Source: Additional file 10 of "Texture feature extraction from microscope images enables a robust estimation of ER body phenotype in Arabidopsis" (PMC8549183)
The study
ER bodies are spindle-shaped compartments, about 5 to 10 µm long, derived from the endoplasmic reticulum, that store β-glucosidases. The authors take confocal images of cotyledon epidermis in Arabidopsis thaliana seedlings (wild type and several ER body-related mutants), segment cells and ER bodies, and measure their shape, texture and displacement over time.

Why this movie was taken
It is one of five time-lapse movies, one per genotype. This one is the leb-1 bglu21-1 double mutant, affected in two ER body β-glucosidases (BGLU23/PYK10 and BGLU21), expressing ER-targeted GFP. Single panel; each frame is a maximum contrast projection of a z-stack. Red: cell walls (propidium iodide). Green: ER bodies at the current time point. Blue: a reference channel made by processing, holding ER body positions at time 0; green and blue overlap appears cyan. 10 frames; the related figure covers 10 s, but this movie's frame interval is not stated. Seedling age, objective and scale are not stated for this movie.

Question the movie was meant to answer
Do ER bodies in this mutant change position over time relative to time 0, and if so how much?

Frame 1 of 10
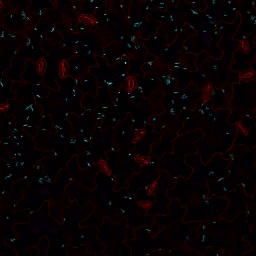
The tissue is cotyledon epidermis: interlocking, lobed pavement cells and paired guard cells around stomata, all outlined by propidium iodide in their walls. ER-targeted GFP marks the ER bodies, spindle-shaped dilations of the ER packed with β-glucosidases. Other work suggests these enzymes stay apart from their glucoside substrates, many of them vacuolar, until tissue damage mixes the two and releases defensive products (PMC6959254). In living pavement cells a large vacuole presses the cytoplasm into a thin layer, where actin and myosin XI motors drive ER and organelle streaming, so ER bodies would be expected to travel.

This double mutant alters two of the stored enzymes, PYK10 and BGLU21. Reducing both is reported to lengthen ER bodies (PMC6959254), so the cargo affects the compartment's shape; whether it also affects mobility is the open question here.

At the start, ER bodies are short rods and dots, dispersed or in small clusters, some close to cell walls. They point in varied directions, and the guard cells show few or none. Nearly every body coincides with its time-0 reference, as it must in a first frame, so this is the baseline. Motion should appear as current GFP leaving these starting sites.

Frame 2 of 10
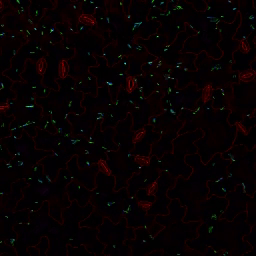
Many ER bodies have already left their starting positions, so loss of normal PYK10 and BGLU21 has not immobilised them. Only about 41% of the ER body area still lies on frame 1 positions, where chance alone would give about 6%, while walls and stomata stay in register, which rules out drift of the seedling. Movement is uneven: the compact cluster to the right of the central stoma has thinned to a faint remnant with one brighter body, yet bodies just left of that stoma and some near other walls have hardly moved.

In a pavement cell at the left, several bodies now lie in a file, as if along a shared cytoplasmic strand. This mix fits myosin-driven streaming along actin bundles, with the stationary bodies probably sitting in quieter cortical ER, though neither actin nor myosin is labelled.

Vacated sites keep little visible reference signal, so departures are better judged against frame 1. Without the frame interval or certain identities, speeds cannot be read.

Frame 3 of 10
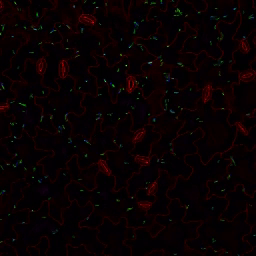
ER bodies keep redistributing within their cells, so the movement seen earlier was not a single early shift. In the left pavement cell, the file of bodies has broken up and the bright rod above it is gone from its site, with a tilted rod now nearby that may be the same body. An alignment this short-lived fits cargo passing along a streaming strand better than a fixed row, though the strand itself is not visible.

Bodies just left of the central stoma, which held their place before, now lie partly beside their time-0 reference. Pausing is therefore probably a temporary state, perhaps brief detachment from motors or entry into slower cytoplasm. A small group farther down and to the left, beside a wall indentation, has barely moved, so mobility still differs locally. Walls and stomata remain in register.

Reference signal remains beside the displaced body near the stoma, an exception among sites that mostly lose it once the body leaves.

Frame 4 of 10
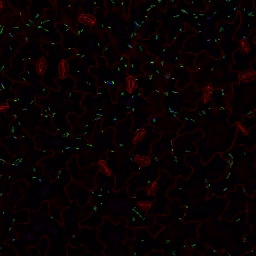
ER bodies continue to travel and regroup, and new files form as old groupings dissolve. Below the lowest stoma, several bodies now lie in a straight diagonal row where only scattered ones were seen before, and in a cell at the right a short cluster has become a longer, curved file. Such linear order is what cargo drawn along actin bundles or cytoplasmic strands would produce, with the curved file probably following cytoplasm squeezed between vacuole and wall, though these tracks are unlabelled.

Regrouping also runs the other way: bodies along a wall bend in the left-centre have gone, and a compact cluster near the top has broken up. Just left of the central stoma, the time-0 reference now lies bare between two bright bodies, so that site has been at least partly vacated. The group by the wall indentation farther down has loosened but still lies near its reference, suggesting local retention rather than complete immobility.

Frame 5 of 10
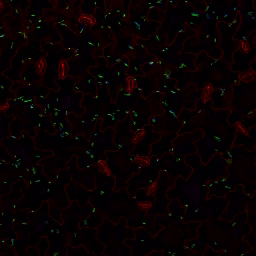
ER bodies remain mobile, and the files seen a moment ago prove transient. The diagonal row below the lowest stoma has gone, and the curved file at the right has lost its lower part while several bodies now string across the neighbouring cytoplasm. Beside the stoma at the left edge, rods have lined up end to end where only scattered bodies lay. This turnover fits cargo entering and leaving streaming strands, probably actin-based, though without tracked identities individual routes are uncertain, and a small focus change that begins to alter some guard-cell outlines could hide or reveal a few bodies.

Slow sites also release their cargo: of the pair left of the central stoma only a small spot at the wall junction remains, and the group by the wall indentation has thinned and spread, weakening the idea of lasting retention there. A few bodies right of centre keep nearly the same places, so motility is still uneven.

The reference signal left of the central stoma has nearly vanished too, so it does not act as a fixed time-0 map here, and direct frame-to-frame comparison is the surer guide.

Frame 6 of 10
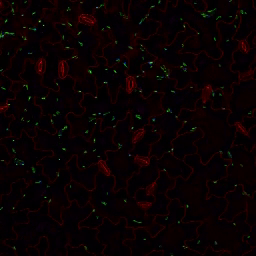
ER bodies are still being carried through the pavement cells midway through the movie, with no sign of a general stop. The end-to-end rods beside the stoma at the left edge have dispersed, leaving single, separated bodies, and most of the row near the lower right wall has gone. At the upper right, where bodies lay scattered, bright rods now form an elongated group, and the GFP signal there has more than doubled. New lines also form: rods string out from the cluster at the upper left edge, and a slanting file appears near the top centre. This matches repeated loading and unloading of streaming strands, although the continuing focus change, plainest in the guard cells at the right edge, could hide or reveal some bodies.

Against this traffic, a few bodies barely move, including one at a wall junction left of the central stoma and others beside walls at lower right. Other work finds relatively stationary ER at contact sites with the plasma membrane (PMC5100027), so these bodies may sit in anchored ER, but no tether is labelled. Mobile and stationary bodies therefore coexist in this mutant.

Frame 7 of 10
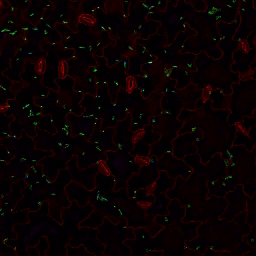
ER body traffic is now gathering cargo as well as dispersing it. In the pavement cell beside the left-edge stoma, bodies that lay separately now form a loose chain of rods, while another group with a short trailing file has assembled in the lower centre, where only a few scattered bodies lay before. The elongated group at the upper right has drawn together into a denser, shorter cluster. Conversely, the slanting file near the top centre has lost its lower rods, leaving a small branched group near its upper end. ER bodies have no known motor of their own, so they are probably pulled along with ER membrane by myosin and collect where streaming slows or strands converge; neither is labelled.

Some bodies persist at the same sites, including one above and to the left of the left-hand stoma of the upper pair and others against nearby walls. Anchored ER remains possible, though a newly arrived body could look the same. Near the lower right walls, some bodies I called stationary have shifted or gone, so residence there can be brief.

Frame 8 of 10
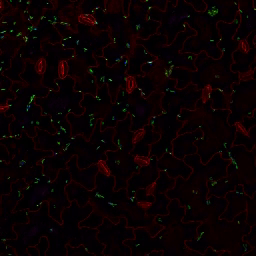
ER bodies are being both drawn together and scattered within single cells, so traffic continues unevenly. Beside the left-edge stoma, the loose chain of rods has given way to a tighter slanting file, lying farther up and near a wall lobe, while the bodies below it are fewer and more spread out. Streaming along one strand could bundle cargo this way, though some rods may have been replaced by others. At the upper left edge, the long rods have yielded to scattered bodies and a new cluster.

Clusters also differ in lifetime. The group at the upper right stays in place but becomes rounder and more compact; bodies may be shuffling within a pocket of slow cytoplasm, perhaps around the nucleus, which is not labelled. Several small spots at walls, including one beside the right-hand stoma of the upper pair and another on a lobe below it, hold position almost exactly. If these are ER bodies, anchored cortical ER remains plausible.

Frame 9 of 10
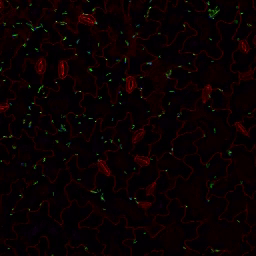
ER bodies keep streaming, and clusters now change shape faster than they change place. The compact group at the upper right has loosened, with a few bodies strung out above it, and its GFP signal has grown, so it is probably taking up bodies as well as rearranging them. It behaves like loosely held cargo in slow cytoplasm rather than a fused aggregate. The reverse happens near the right edge, where a slanting file has been replaced by a tight knot near its upper end, as if bodies had piled up where a strand slows or meets others.

Beside the left-edge stoma, the slanting file has gone; a short group of rods now lies farther up, below the left-hand stoma of the upper pair, while separate bodies occupy the cytoplasm below. The file probably split or moved on, though identities are uncertain.

Small spots at walls around the right-hand stoma of that pair differ in hold. The one on the lobe below stays put, while the one above and beside the stoma now lies nearly a body length away along the wall, by shift or replacement. Local anchoring, possibly in cortical ER, therefore remains plausible only for the first.

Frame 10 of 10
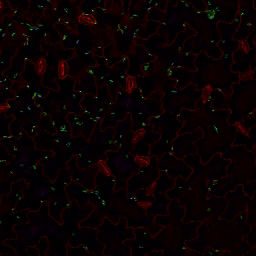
ER bodies are still travelling at the end of the movie, so this mutant shows no sustained arrest over the imaged period. Only about 12% of the ER body area now coincides with frame 1 positions, near the 6% expected by chance. The tight knot near the right edge has dispersed, and new groups appear near the top centre and to the upper right of the central stoma. The rods below the left-hand stoma of the upper pair give way to a clump farther down and to the left, against the wall. The lower-centre group now forms a longer, bent file, consistent with cargo drawn along a strand. The upper-right cluster keeps its place but not its shape: its lower part curves into a rough ring while arms of bodies extend above, favouring a persistent pocket of slow cytoplasm with loosely held contents.

Two wall spots flanking the right-hand stoma of that pair have disappeared, while one on the lobe below remains at its site, so retention at walls is probably often temporary but can last in places.

Altered PYK10 and BGLU21 therefore leave ER bodies mobile, but whether they move faster or slower than wild type requires matched imaging with a known frame interval.

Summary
Cotyledon pavement cells store β-glucosidases in ER bodies and keep these stores in motion within the thin cytoplasm around the vacuole. Other work attributes ER streaming to myosin XI and actin (PMC4033215), neither of which is labelled here. The frame interval is unstated, so times are given as frames.

At frame 1 the bodies lay as dispersed rods and small clusters. By frame 2 many had moved while walls and stomata stayed in register. Through frames 3–5 files of bodies formed and dissolved, consistent with cargo entering and leaving streaming strands. Regrouping continued in frames 6–10: beside the left-edge stoma, bodies formed a chain (frame 7), then a tight file (frame 8), then a short group of rods and separate bodies (frame 9) and a clump at the wall (frame 10). An upper-right cluster assembled at frame 6, was most compact at frame 8, then loosened and gained signal without leaving. Some bodies paused at walls, but several later left. Movement was uneven and did not stop by frame 10.

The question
ER bodies in this mutant clearly change position relative to time 0. The share of ER body area still on frame 1 positions falls to about 41% at frame 2, 25% at frame 3, 14% at frame 6 and 12% at frame 10, with about 6% expected by chance. Most positions are therefore lost early, though bodies exchanging places would count as unmoved. Stable walls exclude seedling drift, but a small focus change, mainly over frames 4–6, could hide or reveal some bodies.

The companion wild-type movie behaves much alike, falling to about 46% at its second frame and 15% at its tenth. This gives no sign that the mutant's bodies are arrested, but one movie per genotype, with intervals and scales unconfirmed, cannot show a modest difference. Distance and speed cannot be read without a scale, a frame interval or secure identities. The processed reference mostly disappears from vacated sites and partly follows current GFP, so overlap with it is not a reliable measure; comparison with frame 1 is.

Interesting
1. Some sites keep or regain bodies. The cluster right of the central stoma faded through frame 4, brightened again at frame 5 and was still occupied at frame 10. This could reflect converging strands or slow cytoplasm, and focus may contribute. Confidence is moderate for occupancy, low for cause. Test: faster imaging with an actin marker, then latrunculin B.

2. A clump at a wall lobe between the upper stomatal pair and the central stoma is absent through frame 5 but stays near one place from frame 6 to frame 10, and a small spot on a lobe below the right-hand stoma of that pair is fixed over the same frames. Moving bodies may be captured there. Confidence is moderate, since bodies could be replaced, and both appear as the focus changes. Test: photoconvert single bodies while imaging ER–plasma membrane contact markers.

3. The upper-right cluster is round in frame 8 and partly ring-like in frame 10, perhaps wrapped around a nucleus. A large cluster also persists in the wild-type movie, so clustering need not be a mutant trait. Confidence is low. Test: a nuclear marker, with cluster lifetimes compared with wild type.

